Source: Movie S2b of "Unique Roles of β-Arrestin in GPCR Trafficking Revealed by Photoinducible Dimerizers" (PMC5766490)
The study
The authors use a pair of plant-derived proteins, CRY and CIB, that bind each other under blue light and separate in the dark. The β2-adrenergic receptor (ADRB2) is fused to CIB and β-arrestin 2 to CRY, so light controls when the two interact in living cells, without a receptor ligand.

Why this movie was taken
It belongs to a pair testing whether the system is reversible. HEK293 cells stably expressing both fusions are filmed with a confocal microscope, with blue (440 nm) light stimulation and then darkness. Only the receptor fusion is shown here (red), through its SNAP-tag, labelled with Alexa Fluor 647 dye for 30 min before imaging and washed; the companion movie shows β-arrestin. Single panel; one image per minute, with a printed clock from 0 to 60 min. The related figure uses 30 min of light before darkness; the switching time for this movie is not stated, but is probably the same. Scale bar 20 µm.

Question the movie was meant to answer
Where is the receptor in the cells over time, and does its distribution change with light or darkness?

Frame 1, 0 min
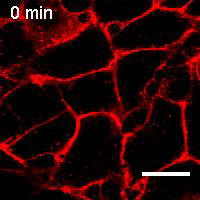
These HEK293 cells hold the β2-adrenergic receptor, a seven-helix adrenaline sensor, almost entirely at the plasma membrane, the expected resting state without ligand. Normally, agonist binding lets GRK kinases phosphorylate the receptor tail. β-arrestin then docks there and links the receptor to AP2 and clathrin, and the receptor is carried into endosomes, from which much of it can recycle. Here blue light should instead bring CRY-tagged arrestin to the CIB-tagged receptor, testing whether arrestin recruitment alone drives internalization, and whether darkness undoes it. The dye was applied before imaging and washed out, so the movie follows an already labelled cohort, probably mostly receptors that were at the surface; receptors made later stay invisible.

At 0 min the SNAP-labelled receptor traces continuous cell borders and leaves most interiors dark. Contacts are strong partly because two neighbouring membranes lie together there, and the thick patches at junctions are probably folded or obliquely cut membrane. The hazy cell in one corner is likely membrane grazed by the optical section rather than cytoplasmic receptor. A few faint intracellular dots may be endosomes from basal uptake during labelling. This sparse background is the baseline: arrestin-driven endocytosis should add puncta inside cells and eventually thin the borders.

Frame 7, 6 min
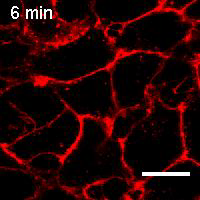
The cells are already starting to internalize receptor, although most of it is still at the plasma membrane. Compact receptor spots rise steadily from about 3% of the labelled signal at 0 min to 4.6% at 6 min, and dots appear inside the large right-hand cell and the cell left of the lower central one. The companion movie of these same cells shows arrestin-CRY diffuse at 0 min and drawn to the receptor-bearing membrane by 1 min. CRY and CIB therefore pair quickly, and the slower growth of puncta probably reflects pit formation, scission and endosome fusion. In Movie S1a the same signal did not rise during five minutes filmed before light, so basal uptake alone is unlikely.

Cell shape changes too. The arched contact over the lower central cell breaks up within about 4 min, leaving a dense patch beside a small rounded space, while thin curved folds reach into the large dark area on the left. Both spaces lack arrestin in the companion movie, so they are probably gaps between cells, with ruffles or filopodia entering them from free cell edges. The patch probably concentrates folded membrane and need not mean receptor clustering. The hazy cell has turned granular, which fits grazed membrane moving through the section.

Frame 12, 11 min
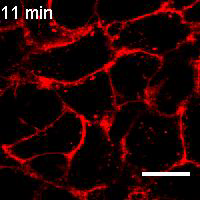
The cells keep internalizing receptor, and by 11 min the puncta are plain in several cells at once, many lying just inside the plasma membrane. They line the underside of the long upper contact, scatter through the large right-hand cell and appear in the lower central cell, which was nearly empty at 6 min. The rise is gradual rather than a burst, with the compact signal staying near 5% of the label. It fits light-recruited arrestin coupling receptors to AP2 and clathrin. Single clathrin vesicles are too small to resolve, so the brighter dots are probably early endosomes built from many fused vesicles, still near their entry sites. Borders remain strong, so most labelled receptor is still at the surface.

The short contact leading to the central dense patch thins and breaks into dots by 11 min, and the right-hand cell's left border loses its lower end. Contact remodelling or focus drift could cause this, so neither proves receptor removal. The hazy cell's signal has condensed into a marginal band, supporting grazed membrane.

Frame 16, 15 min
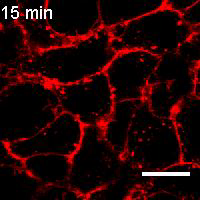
The cells are now loading receptor into endosomes faster. Between 11 and 15 min the clearly separate puncta rise from about 23 to 40 across the field and the brightest ones roughly triple. In the large right-hand cell the faint specks give way to about ten bright puncta spread through the cytoplasm, as expected if incoming vesicles fuse and keep delivering receptor. Most are too close to the resolution limit to show growth in size, so their brightness is the better sign. In the companion movie many of them also carry arrestin-CRY: light keeps arrestin with the receptor after entry, whereas native β2-receptors usually lose it near the surface. In other cells endosome fusion depends on Rab5 and its tethers. Beads also appear along the vertical contact below the central junction, clearest at 14 min, probably endosomes just under the membrane. The response is uneven: the lower central cell still shows only faint dots, perhaps because fusion-protein levels or focal depth differ. Borders stay strong, so surface receptor still dominates.

The broken contact beside the central dense patch has rejoined, and the vertical contact now runs down to it. This favours junction remodelling or focus drift over receptor removal as the cause of the earlier gap.

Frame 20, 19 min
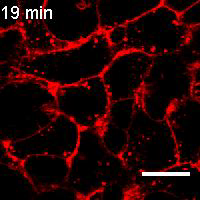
Receptor uptake is spreading through the cell sheet. By 19 min the lower central cell, which had lagged, holds distinct puncta, and more fill the upper-left cell and line the borders of the upper-right cell. Receptor is probably still entering through arrestin and AP2 while earlier vesicles fuse, so the weak response noted at 15 min was at least partly a delay or a matter of focal depth. In the large right-hand cell the scattered puncta dim by 17 min, and by 19 min the brightest sit near its lower left corner. Moving endosomes cross a thin optical section, so this need not mean recycling or degradation. Borders remain strong, showing no clear surface depletion.

Membrane also curls into loops, one at the edge of the large left-hand space at 16 min that becomes a fuzzy tuft, another in the space at the top from 18 min. The companion movie shows no arrestin-filled cytoplasm in either space, so these are probably gaps, and the loops are free membrane edges folding into them. At micrometre scale they are far too large for clathrin vesicles and are probably actin-driven ruffles, though macropinocytic cups are possible.

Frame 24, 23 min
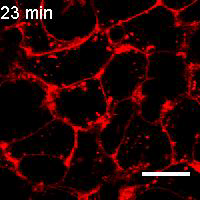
The cells keep accumulating receptor in endosomes, now most clearly in the central cell, where bright puncta gather along the lower membrane. Two stand just inside its lower left border at 22 min and only one obvious dot remains there at 23 min, while beads fill the stretch leading to the dense patch. Such minute-scale changes suit mobile endosomes, or ones leaving the optical section. The cell's middle stays empty because the nucleus, which excludes arrestin in the companion movie, confines endosomes to a thin rim of cytoplasm. Many of the rim puncta carry arrestin there too, so receptor and arrestin are still travelling together. The large right-hand cell keeps scattered puncta and gains a beaded row along its lower edge from 22 min. Uptake looks gradual, and strong borders still show no clear surface depletion.

Membrane remodelling continues separately. The tuft in the left-hand gap disappears as the central cell's left edge thickens into a lumpy band, perhaps a ruffle folding back onto the cell, and the loop in the upper gap opens into branching strands. This favours actin-driven ruffling over closed macropinocytic cups.

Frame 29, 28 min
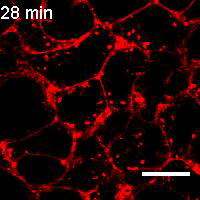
The cells now hold close to their largest endosomal pool: compact receptor reaches about 9% of the labelled signal at 28 min, roughly three times its starting share. Bright puncta multiply in the upper-right cell above the thick junction and along the central cell's lower rim. In the companion movie these puncta stay strongly arrestin-positive, so the light-driven complex still persists on endosomes as vesicles arrive and fuse.

The cell to the right of the central one changes most. Its outer border turns beaded by 25 min and has a gap by 28 min; its lower contact gives way to a row of separate puncta between 25 and 26 min, which persists. These puncta carry arrestin, so they are probably endosomes in a thin strip of cytoplasm rather than fragments of broken membrane. The outer border faces an arrestin-free space, probably a gap between cells, so movement of that free edge could explain its patchiness. The large right-hand cell's border also becomes patchy. Continuous borders have dimmed by only about a tenth since 0 min, which uptake or dye bleaching could each explain, so surface depletion is modest at most.

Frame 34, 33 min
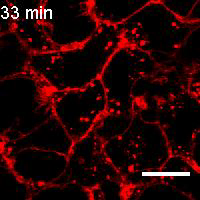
The cells keep their endosomal receptor at 33 min, but arrestin is beginning to let go. In the companion movie of the same cells, arrestin follows the receptor closely until 31 min, then leaves the puncta while the cytoplasm brightens. This fits light ending near 30 min and CRY separating from CIB. Receptor does not follow: compact receptor stays above 8% of the label, and bright puncta are as numerous as at any time. Arrestin release can be quick, while receptor must still be sorted and carried back. Around the upper-right junction, bright puncta remain and stand apart as the dense membrane there shrinks.

The large right-hand cell, now rounded, shows a spray of fine puncta at 29 min, fewer and fainter by 33 min. Because it appears so abruptly, a focal or recording change is likelier than a burst of uptake.

The left-hand junction gathers membrane into a dense patch whose fine folds radiate into the neighbouring gap, while the contact below straightens and thins. Actin-driven ruffling at a free edge probably explains this better than receptor traffic.

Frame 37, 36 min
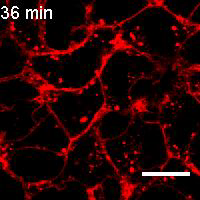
Receptor remains in endosomes at 36 min while roughly half of the arrestin has already come off. The companion movie shows arrestin's match with receptor falling about halfway to its later floor by 36–37 min, some 6 min after the apparent switch to darkness, with arrestin refilling the cytoplasm. The number of bright receptor puncta stays about the same across the field, so losing arrestin does not at once empty endosomes.

In the central cell, two neighbouring puncta touch at 34 min and form one body by 35–36 min, about 5–6 µm² in area. It still carries strong arrestin, and may be fused endosomes, which elsewhere use Rab5, tethers and SNAREs, or a tight cluster. This is local: sizes do not shift generally. The large right-hand cell keeps its scattered puncta.

The contact between the central cell and the one above becomes smoother and fuller, but that alone does not show receptor returning to the surface. Ruffling continues: the left-hand patch's radiating folds collapse into granules and short loops, while another fold enters the gap at the top.

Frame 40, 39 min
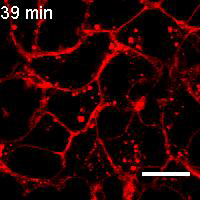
The cells still hold receptor in endosomes at 39 min, about 9 min after the apparent switch to darkness, so any return to the surface is not yet visible. The large body in the central cell persists with a smaller punctum beside it, and in the companion movie it still carries more than twice the arrestin of the surrounding cytoplasm although many smaller puncta have lost theirs. The large right-hand cell shows more prominent puncta, from continued fusion or a shift in focus. In other HEK293 cells about half of internalized β2-receptor returns within 15 min once agonist is blocked, but a receptor fused to Gαs at its C-terminus did not recycle detectably within an hour (PMC2569931). SNX27 and retromer sort this receptor through its C-terminal PDZ motif (PMC8083963). If CIB sits at that end it might likewise slow return, but that is a guess.

The contact between the central cell and the one above thins and bows downward, revealing beads on the central cell's side. The granular folds at the left-hand junction give way to a more continuous border, while the short contact into the dense patch rejoins, fitting junction remodelling rather than receptor recycling.

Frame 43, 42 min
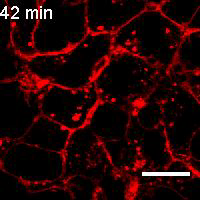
The cells still hold receptor in endosomes at 42 min, about 12 min after the apparent switch to darkness, although most of their arrestin is back in the cytoplasm in the companion movie. Bright receptor puncta are nearly as numerous as at 33–36 min, so there is no general clearance yet. In the central cell, the large body stretches into an irregular shape at 40–41 min and is lumpy and more compact by 42 min, with small puncta beside it. It keeps about twice the cytoplasmic arrestin level, so complexes persist longer there. It may be a tight endosome cluster or one endosome extending tubules; no departing carrier is resolved. In the large right-hand cell, several separate puncta give way to a clump near its lower end, through endosome gathering or a shift in focus.

The thick contact on the right side of the cell above the central one opens from 40 min into two membranes around a dark lens, supporting the idea that doubled membrane makes junctions bright. A rounded, arrestin-free space to the right of the central cell has grown from about 70 to 150 µm² since 36 min, probably a gap opening as neighbours pull apart. The left-hand junction again gathers granular folds around a dense patch, fitting continued ruffling.

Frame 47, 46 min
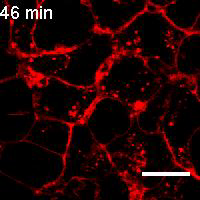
Large receptor-filled endosomal bodies are giving way to finer puncta in at least three cells, about 16 min after the apparent switch to darkness. In the central cell the large body stretches with a trail of puncta at 43–44 min, then resolves into a group of smaller puncta by 46 min. The companion movie adds the timing: its arrestin falls from about 1.9 times the cytoplasmic level at 44 min to nearly that level by 46 min, just as it comes apart. Elsewhere arrestin's overlap with receptor has already reached its floor. Similarly, the upper-right cell's bright bodies give way to many fine ones, and the large right-hand cell's clump spreads out. Endosomes could be splitting or budding recycling carriers once arrestin leaves, or a tight cluster could be loosening; the coincidence does not prove a cause. Membranes stay equally sharp, so general defocus is unlikely, but no receptor is seen reaching the surface.

The lens beside the upper cell narrows by 43 min into a broad, bubbly band. The upper contact loses its right end by 46 min, the left-hand folds compact again and the arrestin-free gap beside the central cell widens, showing continued remodelling of the sheet.

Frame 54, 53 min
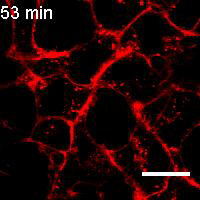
The cells have cleared a good part of their endosomal receptor, about 23 min after the apparent switch to darkness. Compact receptor falls from about 7% of the labelled signal at 46 min to 5% at 53 min, and the brightest puncta drop from about 18 to 6 across the field. Borders stay equally sharp, and overall dimming since 30 min is only about 15%, so general defocus or bleaching alone does not explain it, though local shifts in depth could contribute. In the central cell the puncta cluster stays bright to about 50 min, then breaks into finer, fainter specks; the upper-right cell likewise keeps mostly fine puncta. With arrestin gone, endosomes could be shedding receptor into recycling carriers, but dispersal into spots too faint to detect, or degradative sorting, would look the same. Puncta persist in the large right-hand cell, so clearance is incomplete.

The bubbly band beside the upper cell tightens into a smooth contact from 50 min, probably neighbours pressing together. The arrestin-free gap next to the central cell has reached roughly 330–360 µm², so cells around it are probably retracting or rearranging. Elsewhere, the dense patch on the right joins a continuous contact running downward, and a lower-left contact shifts and becomes beaded.

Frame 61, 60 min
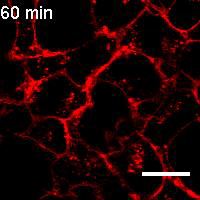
The cells end with part of their endosomal receptor cleared and part retained. From 53 to 60 min compact receptor stays near 5–6% of the labelled signal, below its 8–9% peak but above the 3% at 0 min, and few very bright puncta return. In the central cell, faint specks at 53–56 min are followed by a chain of distinct small puncta at 58–59 min and a clump at 60 min, so some endosomes persist or move back into focus. The large right-hand cell also holds a dense stack of puncta. Arrestin is diffuse in the companion movie, with little enrichment on receptor puncta. Receptor clearance therefore lags arrestin release and is incomplete after about 30 min of apparent darkness. Some receptor may have recycled unseen against the strong borders, while the rest could be retained or sorted to lysosomes, where the covalently attached dye could outlast the receptor.

Membranes keep moving: the central cell's thick edge bends into a step from 58 min, and curled folds enter the neighbouring space by 59 min. That space contains no arrestin and has grown to about 420 µm², so it is probably a gap, with ruffles entering from the cells around it.

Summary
ADRB2 normally waits at the plasma membrane until agonist and GRKs prepare it to bind β-arrestin, which links it to AP2 and clathrin. Here blue light makes CRY-arrestin bind receptor-CIB without agonist. At 0 min the labelled receptor outlined the HEK293 cells, with few internal dots. The companion movie of the same cells shows arrestin joining the membrane by 1 min. Internal receptor then rose gradually: compact spots held about 3% of the label at 0 min, 5% by 9–11 min and 8–9% from 26 to 41 min, spreading to cells that had lagged while borders stayed strong. Arrestin travelled with receptor into many of these endosomes. From 31 min arrestin left them, about half by 36–37 min and nearly all by 45 min, which places the switch to darkness near 30 min. Receptor stayed in bright bodies to about 43 min; these broke into finer puncta at 43–50 min and the compact share fell to 5–6%, where it remained at 60 min. Meanwhile arrestin-free spaces, probably gaps between cells, widened, and ruffles folded into them.

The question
Receptor begins almost entirely at the plasma membrane (0 min), gains an endosomal pool in light (11, 15 and 28 min) and keeps most of its label at the surface. Movie S1a, with five minutes before light, shows no rise until light begins, so the pair of movies supports light-driven internalization, although neither is an unlit control of full length. In darkness arrestin reverses clearly and receptor only partly and later: the endosomal pool is intact at 33–42 min and loses roughly half of its gain by 53–60 min. General defocus and bleaching do not account for this fall, since membranes stay sharp and the label dims by only about 15%. No return to the borders can be seen, so recycling, dispersal into unresolved carriers and degradation remain possible. In other HEK293 cells half of the wild-type receptor recycles within 15 min, but a C-terminal Gαs fusion blocked this (PMC2569931), so the CIB tag might slow return.

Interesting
First, arrestin leaves before receptor does, and the largest body in the central cell came apart at 44–46 min just as it lost its arrestin. Bound arrestin may hold receptor back from recycling carriers. The timing is clear but rests on one body, and the cause is a guess; Rab5, Rab11 and SNX27 markers with continuously lit controls would test it.

Second, cells responded unevenly: the large right-hand cell had many puncta at 15 min while the lower central cell lagged until 19 min. Arrestin level alone seems a poor predictor, since the upper-right cell has little arrestin yet forms bright puncta. Focal depth may contribute; measuring both fusions and whole-cell uptake would test this.

Third, one arrestin-free space beside the central cell grew about sixfold, from 70 to 420 µm², between 36 and 60 min, and membrane folds repeatedly entered such spaces. Calling them gaps is an inference, because non-expressing cells would also lack arrestin. Similar ruffles mark free cell edges before light in Movie S1c, so light-recruited arrestin is not needed for them. A cell-filling dye and an unlit control would show whether light or ordinary motility loosens the sheet.

